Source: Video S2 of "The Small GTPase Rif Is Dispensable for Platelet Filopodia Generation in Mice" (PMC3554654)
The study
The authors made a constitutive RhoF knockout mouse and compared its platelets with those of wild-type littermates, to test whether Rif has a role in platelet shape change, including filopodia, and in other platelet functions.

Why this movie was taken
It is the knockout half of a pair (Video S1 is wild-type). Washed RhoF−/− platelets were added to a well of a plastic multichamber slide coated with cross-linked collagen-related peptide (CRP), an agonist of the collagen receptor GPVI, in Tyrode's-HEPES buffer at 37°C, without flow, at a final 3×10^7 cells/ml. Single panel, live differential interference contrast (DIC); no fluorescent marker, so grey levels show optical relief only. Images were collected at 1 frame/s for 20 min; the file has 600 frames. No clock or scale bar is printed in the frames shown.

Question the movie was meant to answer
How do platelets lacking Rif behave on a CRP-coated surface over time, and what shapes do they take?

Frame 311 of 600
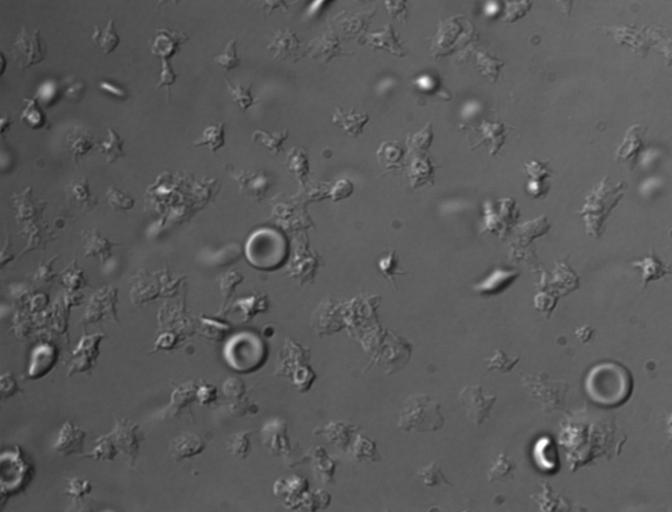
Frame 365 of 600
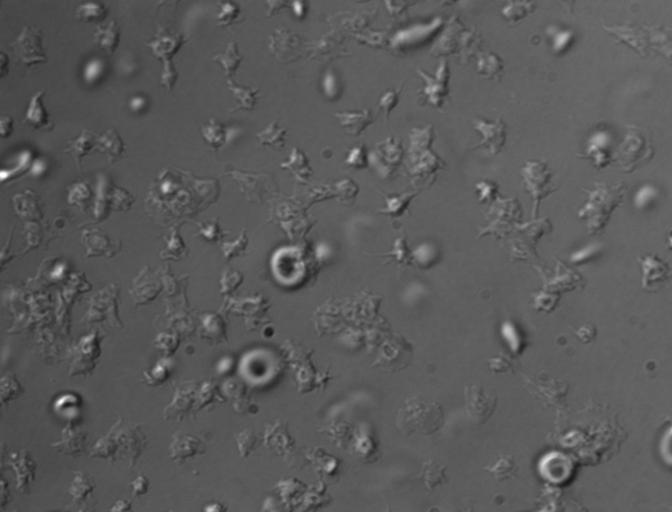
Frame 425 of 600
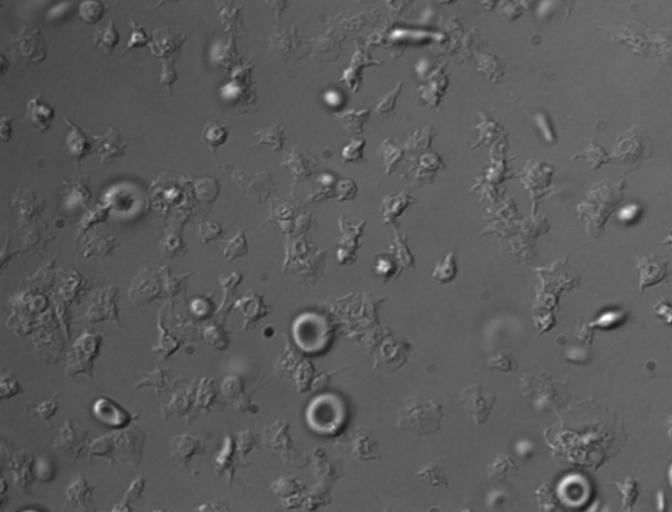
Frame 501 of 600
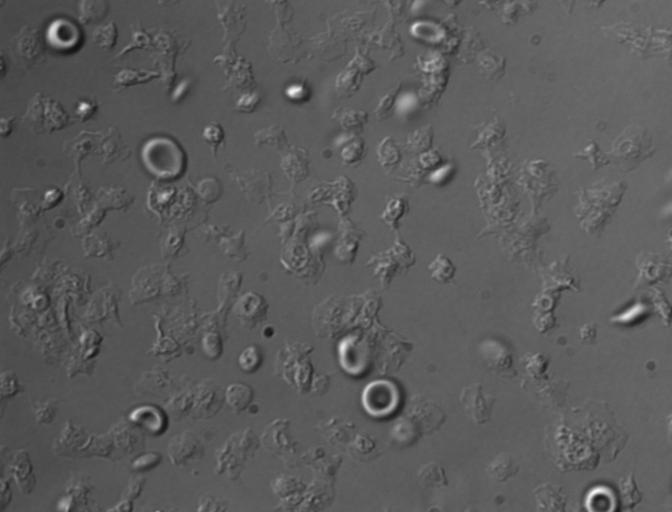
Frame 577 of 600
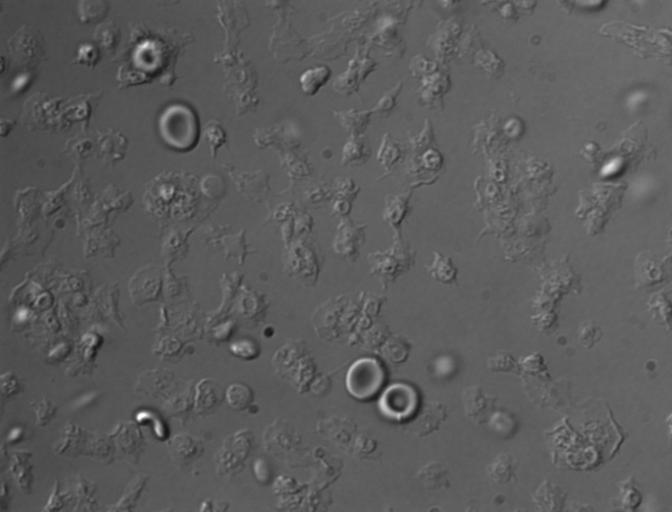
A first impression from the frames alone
A smooth disc held at the end of a stalk flips for hundreds of file frames without spiking or spreading on CRP. Seen: the body at the stalk end appears as a smooth oval, square, rod or face-on disc in turn (311, 325, 445, 462, 479, 530, 581, 599) but stays at about the same place. At 445 and 496 it shows faint cross-bands or lobes. Other platelets in the same field become spiky within about 4-10 file frames of settling. Inference: it may be tethered by a small patch with too little GPVI contact to activate, it may have become refractory or exhausted, or it may be a rounded fragment or end-bulb of the stalked cell that keeps a disc-like form. The bands could be internal structure such as a folded marginal coil, or surface folds.

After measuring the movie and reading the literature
One platelet stays a flipping disc on CRP
One platelet at the end of a stalk keeps turning like a coin for about half the movie without spreading on an activating surface; a similar unspread platelet was seen in the wild-type movie, so losing Rif is not needed for it.

What caused this behaviour is untested: the file has no signal for calcium, granule release, integrins or height. What follows is what was seen, in one cell.

Platelets that settle on CRP usually lose their disc shape quickly. One body at the lower end of a thin stalk does not spread. Followed at one- or two-frame steps from about 276 to 599, it shows no gap and no exchange. Its centre stayed within 17 px of the mean (38 readings). It alternates between a faint face-on oval and a bright thin rod, as a turning disc would.

The first reader called it smooth. That holds at 296-318 and after about 490, but between 320 and 450 it is granular, ridged or banded. Tilt, focus or a flat cell beneath could explain this; a mild shape change that later reverses is possible. DIC cannot say whether the bands are a coiled marginal band.

Three of three hand-picked cells that landed close by changed shape: one was spiked within four frames, one was soon lobed, one became spiky and later spread. So that patch of surface can activate platelets, and a small contact on other platelets is a fair explanation for the exception. But two findings weaken it. A second unspread platelet hovers to the lower right with no visible anchor, so remaining in one area is not proof of a tether. And in the wild-type CRP movie a smooth, often teardrop-shaped body flips at about 238-414 with no visible stalk before leaving. A platelet that simply responds poorly is therefore a serious alternative. A neighbouring red cell did move about 100 px in 120 frames, so loose cells can drift away.

The wild-type body shows that Rif loss is not required; whether it alters how often this happens was not counted. In the knockout fibrinogen movie discs flip at one site, but several cross there and one identity is plausible only from about 462. The wild-type fibrinogen movie was too crowded.

How the cell arrived is hidden by a red cell at 250-277, so a re-rounded part of the earlier lobed cell remains possible.

The paper does not describe the event, but Fig 3D plots a small discoid class on CRP in both genotypes; Fig S1 is another assay. The nearest paper opened filmed floating, intermittently attaching discs by DIC on collagen IV and fibrinogen; low-activation tethered discs are known under flow. What is left is one long-lived example on CRP, of modest interest.

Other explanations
1) Partial, reversible shape change (ridged at 320-450, disc after about 490), about 15%. For: order of appearances. Against: tilt, focus and the cell below alter DIC relief. May coexist with the main explanation.
2) A poorly responsive platelet (refractory, exhausted or damaged) that would not spread wherever it sat, about 15%. For: the unanchored unspread bodies here and in WT, and Fig 3D's discoid minority. No test possible.
3) Re-rounded body or end-bulb of the lobed cell seen at 190-250, about 8%. For: it occupied the site, and arrival of the rounded body is hidden by a red cell at 250-277. Against: a separate flat lamella stays below at 270-290 and the disc swings independently.
4) Successive platelets taking turns, about 2% after 326; this does happen or cannot be excluded at the S4 site.
5) Fully activated but only blurred: unlikely, it is sharp face-on and edge-on.
6) Rif loss as a requirement: not supported, 1 WT case. A difference in frequency is untested.

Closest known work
Nearest: PMC7281675 (opened, passages). DIC of platelets on collagen IV and fibrinogen; floating discs, intermittent attachment and detachment, full spreading in only a fraction on fibrinogen. Left as new: on CRP, one body beside a stalk flipping for hundreds of frames without spreading.
PMC5852038 (opened, passages): minimally activated, weakly adherent discoid platelets in the outer thrombus shell; under flow, bulk.
PMC3806794 (opened, passages): membrane tethers and discoid aggregation in shear gradients; under flow.
PMC5860797 (abstract only): marginal band coils on activation; relevant to the bands, untested.
PMC3554654: source.

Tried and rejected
Duplicate frames or splices. Stage drift. Turn-taking by platelets after 326. A lower-left candidate was a red cell. Automatic disc tracker found it in only 172 of 321 frames; not used. Red-cell track after 431 discarded because it switches cells. The motion-energy scan mostly finds red cells and gives no rate; the target is not among its ten strongest sites in any window. S4 as a single cell for 300 frames: withdrawn after 2-frame sampling. First version said the disc ended about 9 px from its position at 292; the correct start frame is 308.

